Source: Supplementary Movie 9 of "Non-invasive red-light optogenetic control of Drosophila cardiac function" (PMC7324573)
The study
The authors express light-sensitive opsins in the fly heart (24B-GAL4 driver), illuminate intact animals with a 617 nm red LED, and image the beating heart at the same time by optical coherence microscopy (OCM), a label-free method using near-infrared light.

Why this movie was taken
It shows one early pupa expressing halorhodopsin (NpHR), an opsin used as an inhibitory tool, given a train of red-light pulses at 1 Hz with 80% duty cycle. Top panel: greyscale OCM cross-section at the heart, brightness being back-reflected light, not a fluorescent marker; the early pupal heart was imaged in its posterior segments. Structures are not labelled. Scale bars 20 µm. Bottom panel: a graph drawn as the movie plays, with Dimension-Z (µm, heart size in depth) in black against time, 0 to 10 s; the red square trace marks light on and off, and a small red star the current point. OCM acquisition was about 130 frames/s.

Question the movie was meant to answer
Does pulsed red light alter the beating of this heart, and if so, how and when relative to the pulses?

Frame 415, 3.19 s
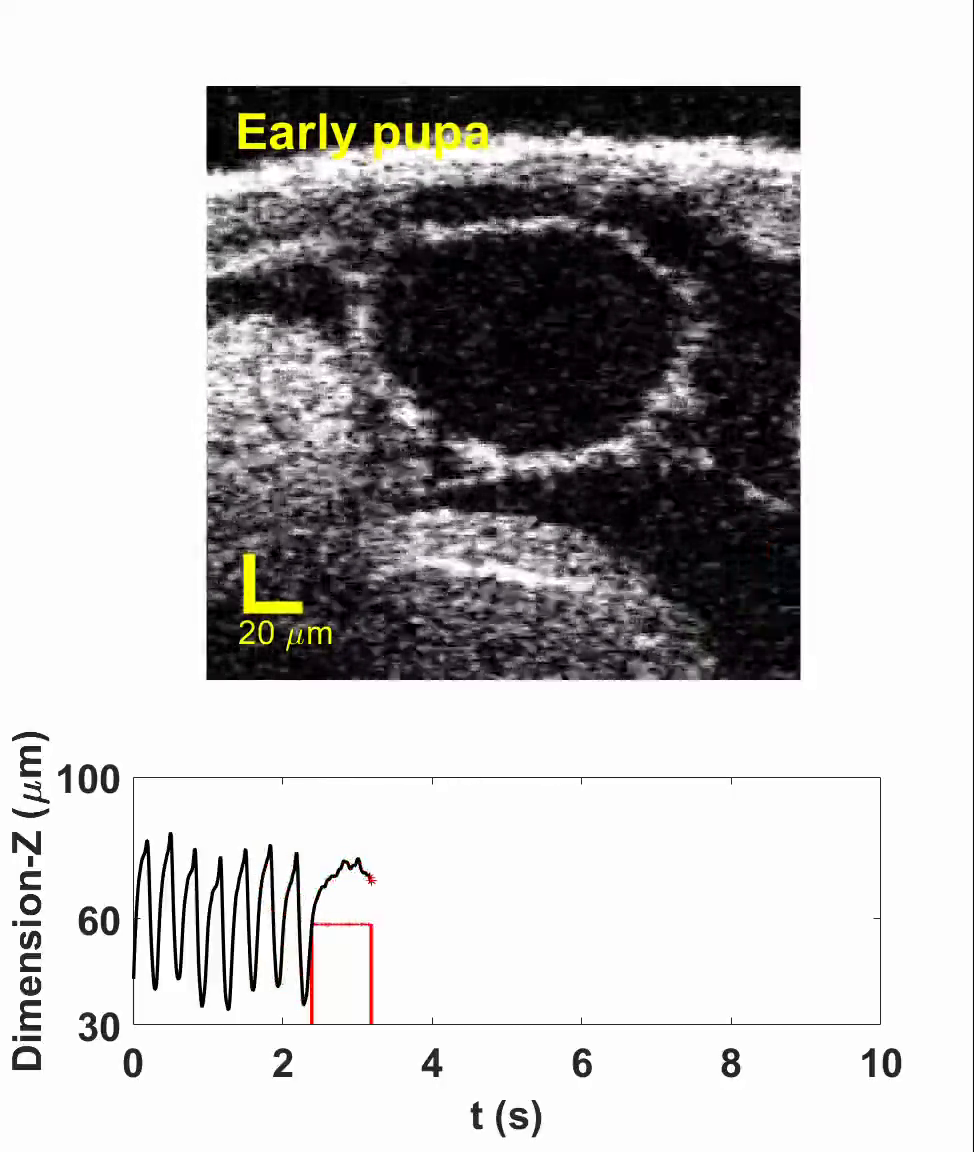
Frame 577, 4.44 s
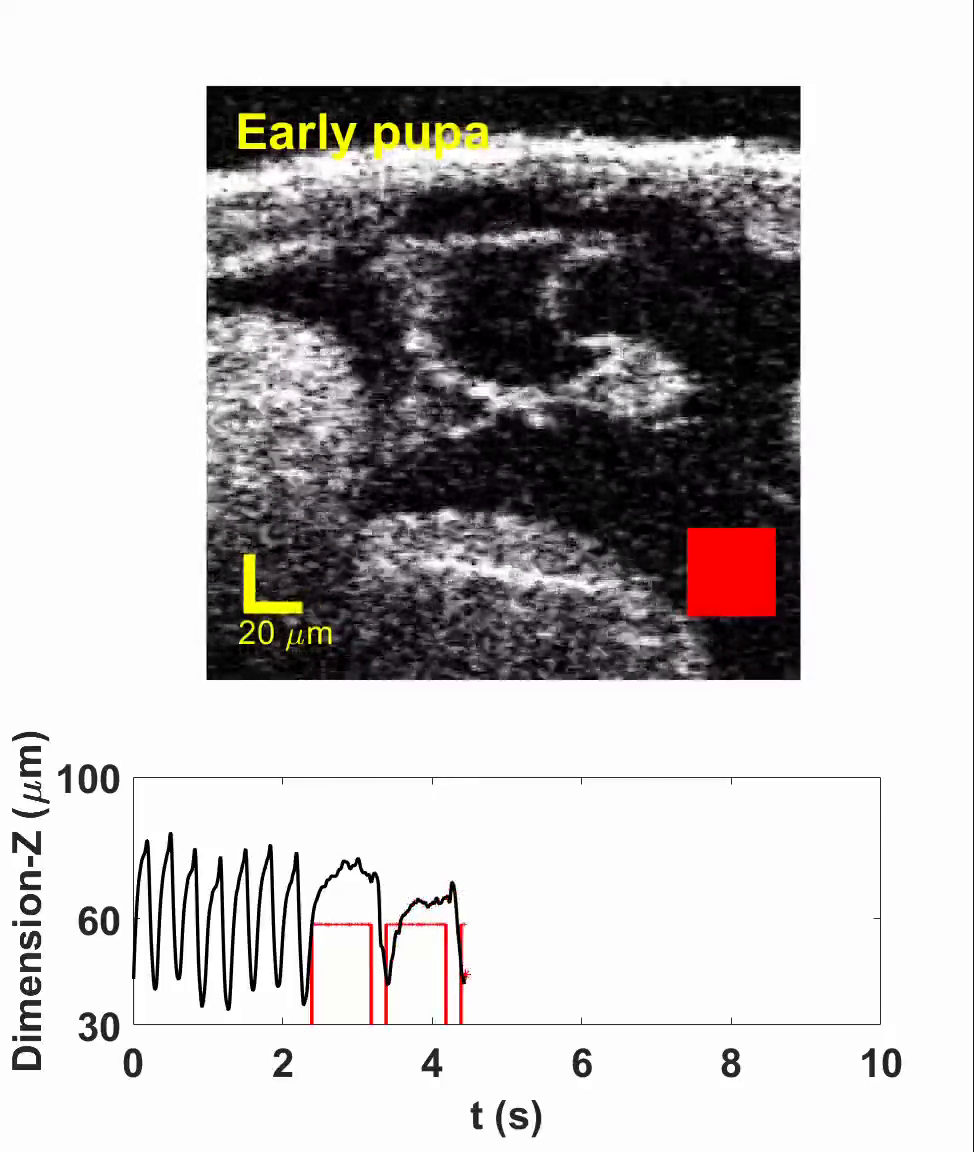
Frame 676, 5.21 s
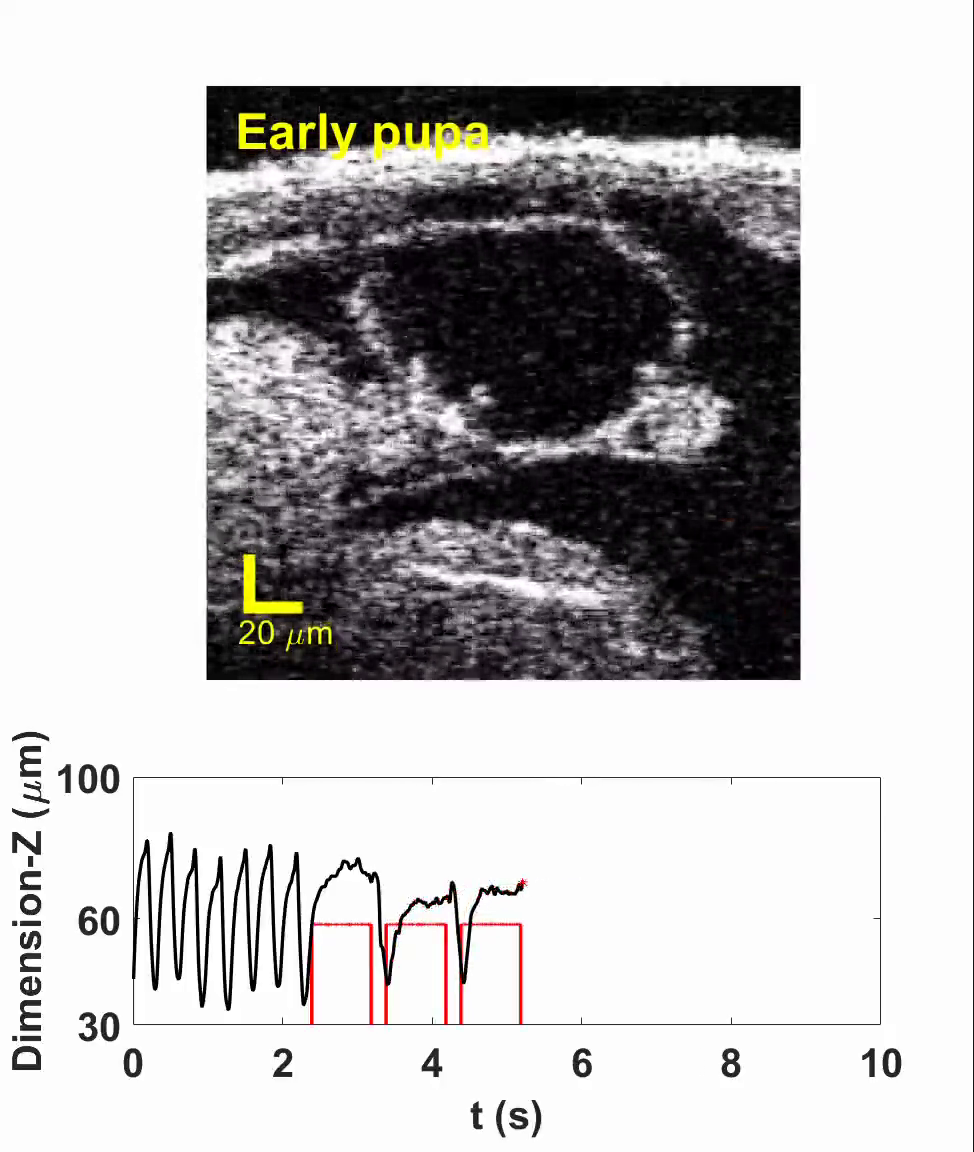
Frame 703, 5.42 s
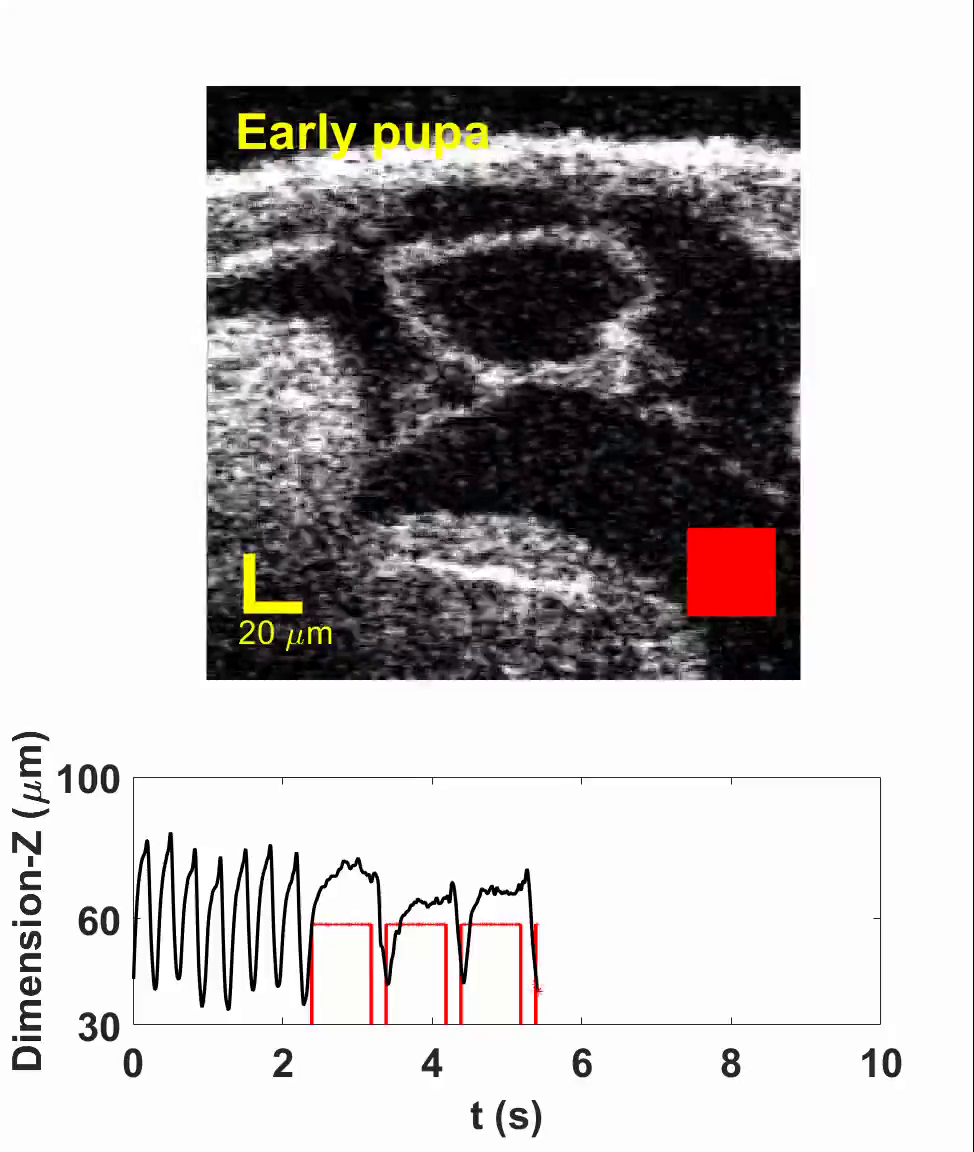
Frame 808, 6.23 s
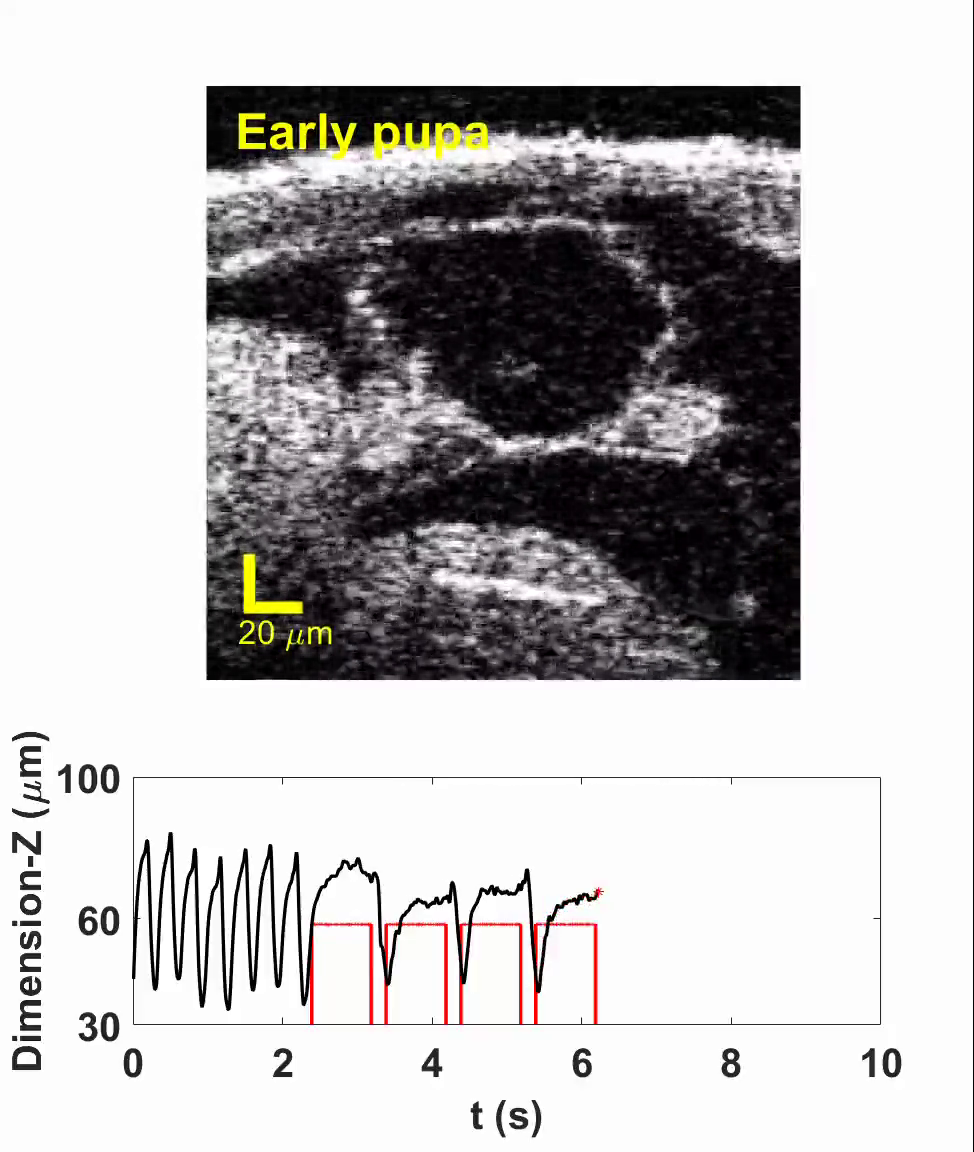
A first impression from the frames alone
The tissue around the heart shifts during the light train and comes back after it, suggesting that light acts on more than the heart. Seen: through seven unlit beats the lateral fat body on the clump side stays in the section. During the first pulse (between about 2.6 and 3.1 s) it withdraws from view, the clump thins, fine strands appear and the space below the heart widens. The lobe is largely absent through the lit train, apart from fragments at the edge late on, and is fully back by 7.82 s. It does not return in each 0.2 s dark gap, so it follows the train more slowly than the heartbeat does. Established: 24B-GAL4 drives in muscles besides the heart. Inference: body-wall or alary muscles also lose tone under light, moving the heart through the section and perhaps changing haemolymph pressure. Some of the cardiac size and shape effects could then be indirect.

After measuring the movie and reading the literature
Tissue beside the heart shifts during red light
When red light stops or paces the heart in the fly pupae examined here, the fat tissue beside it also slowly shifts and returns afterwards, but these films cannot tell whether the altered heartbeat or other light-sensitive muscles cause it.

The cause cannot be settled here: the deciding tests (a heart-only driver, a driver sparing the heart, wild-type cross-sections, volume imaging) do not exist in this data set.

What is seen is solid. In Movie 9 the fat lobe beside the clump leaves the section during the first red pulse and returns 0.4-0.7 s after the last. In 5 of 5 pulses it is more absent than in any pre-light frame, and the opposite fat body is deeper than in all but one glitch frame, although its pulse-1 depth is matched by later dark frames. The skin stays put on average, so the organs slide beneath it. The first reader overstated some points: the lobe swings with every unlit beat, it does respond in the first dark gap and is then out of frame, and the clump reappears under light.

Four of five other movies, about three further pupae, show the same kind of shift: NpHR Movies 6, 13 and 15, and ReaChR Movie 2, where light paces the heart. The larval movie drifts too much to count.

The evidence on cause is split. For the heart: the Movie 9 lobe follows an ordinary diastole for 0.21 s and then carries on because no beat recalls it, though only 0.12 s of that was lit; in Movie 2 the tissue stays out through a dark beatless pause and returns with the next spontaneous beat. Against the heart alone: in Movie 6 the retreat exceeds every dark pause of equal length (19 of 19 at 0.18 s, 6 of 6 at 0.30 s, one lit event); gap beats fail to restore position in 4 of 4 gaps; return lags renewed beating by half a second in Movie 6 and longer in Movie 15.

The first reader's alternative has outside support. The same cross hyperpolarises body-wall muscle in larvae (PMC6789470), and alary muscles tie heart, fat body and cuticle together (PMC10822924). Nothing in the images identifies such a muscle. I put heart-coupled mechanics at 45% and other muscles at 43%.

Figs 2b, 4 and 5a show altered surroundings during light, unremarked; the text read does not discuss it. The useful caution is that heart size in lit and unlit periods may come from different slices. How much size this explains was not measured. I saw nothing that challenges the heart-rate results.

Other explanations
1. Light also changes tone of alary or body-wall muscles (first reader). About 43%. For: the same opsin stock and 24B-GAL4 cross hyperpolarises body-wall muscle as well as heart in larvae (PMC6789470); alary muscles join cuticle, heart and fat body and deform strongly (PMC10822924); points 1, 2, 4, 5 and 6 above; Movie 13 gap narrows from 29 to 18 px after light-off before the first full contraction. Against: no departure from an ordinary diastole in Movie 9's first 0.21 s; fixed cuticle in Movie 9; Movie 2 return waits for a beat. No such muscle is seen in the images and pupal muscle was not recorded.
2. Haemolymph redistribution from changed pumping, about 8%. Space beneath the heart widens, but no volume data; shift occurs with both slowed and speeded hearts.
3. Stage drift, focus or display artefact, about 2%: cuticle fixed in Movie 9; light-linked in several movies. Small skin texture changes in Movies 6 and 2 keep it above zero.
4. Heat or opsin-independent light response, about 2%: early-pupal wild-type M-modes look unchanged (Figs 2b, 4b), but they do not sample lateral tissue.

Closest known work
Nearest: PMC6789470 (opened, keyword passages). Same: opsin stock 41752 with 24B-GAL4; light stops the heart and hyperpolarises body-wall muscle m6. Differs: larvae, electrodes in dissected animals, no tissue displacement in the passages read. Left as new: the slow reversible shift of fat body around the pupal heart during illumination. PMC10822924 (opened, keyword passages; review): alary muscles connect exoskeleton and heart, contact fat body, deform in crawling; role in haemolymph flow unsettled. No light or arrest. PMC7324573 (source, opened): shows it, does not report it. PMC10710430, PMC4758921, PMC2944847: search openings only, not opened; none mentions such a shift.

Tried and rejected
Stage drift in Movie 9: cuticle tracked, rejected. Gut depth as evidence: dropped, because the tracker hit its window edge at 225 px. Beat-kick model: underpredicts the train but also fails afterwards, weak evidence only. Single-column heart size: dropouts, not used for size claims. Movie 2 dorsal-wall tracker stuck at 55 px, discarded; beats read from kymographs. Movie 13 skin box lay in background (correlation 0.21 before light), uninformative. Quiet-time match at 0.42 s in Movie 6: no dark pause that long (n=0). Movies 13 and 15 have coarse timing (about 10 frames/s).

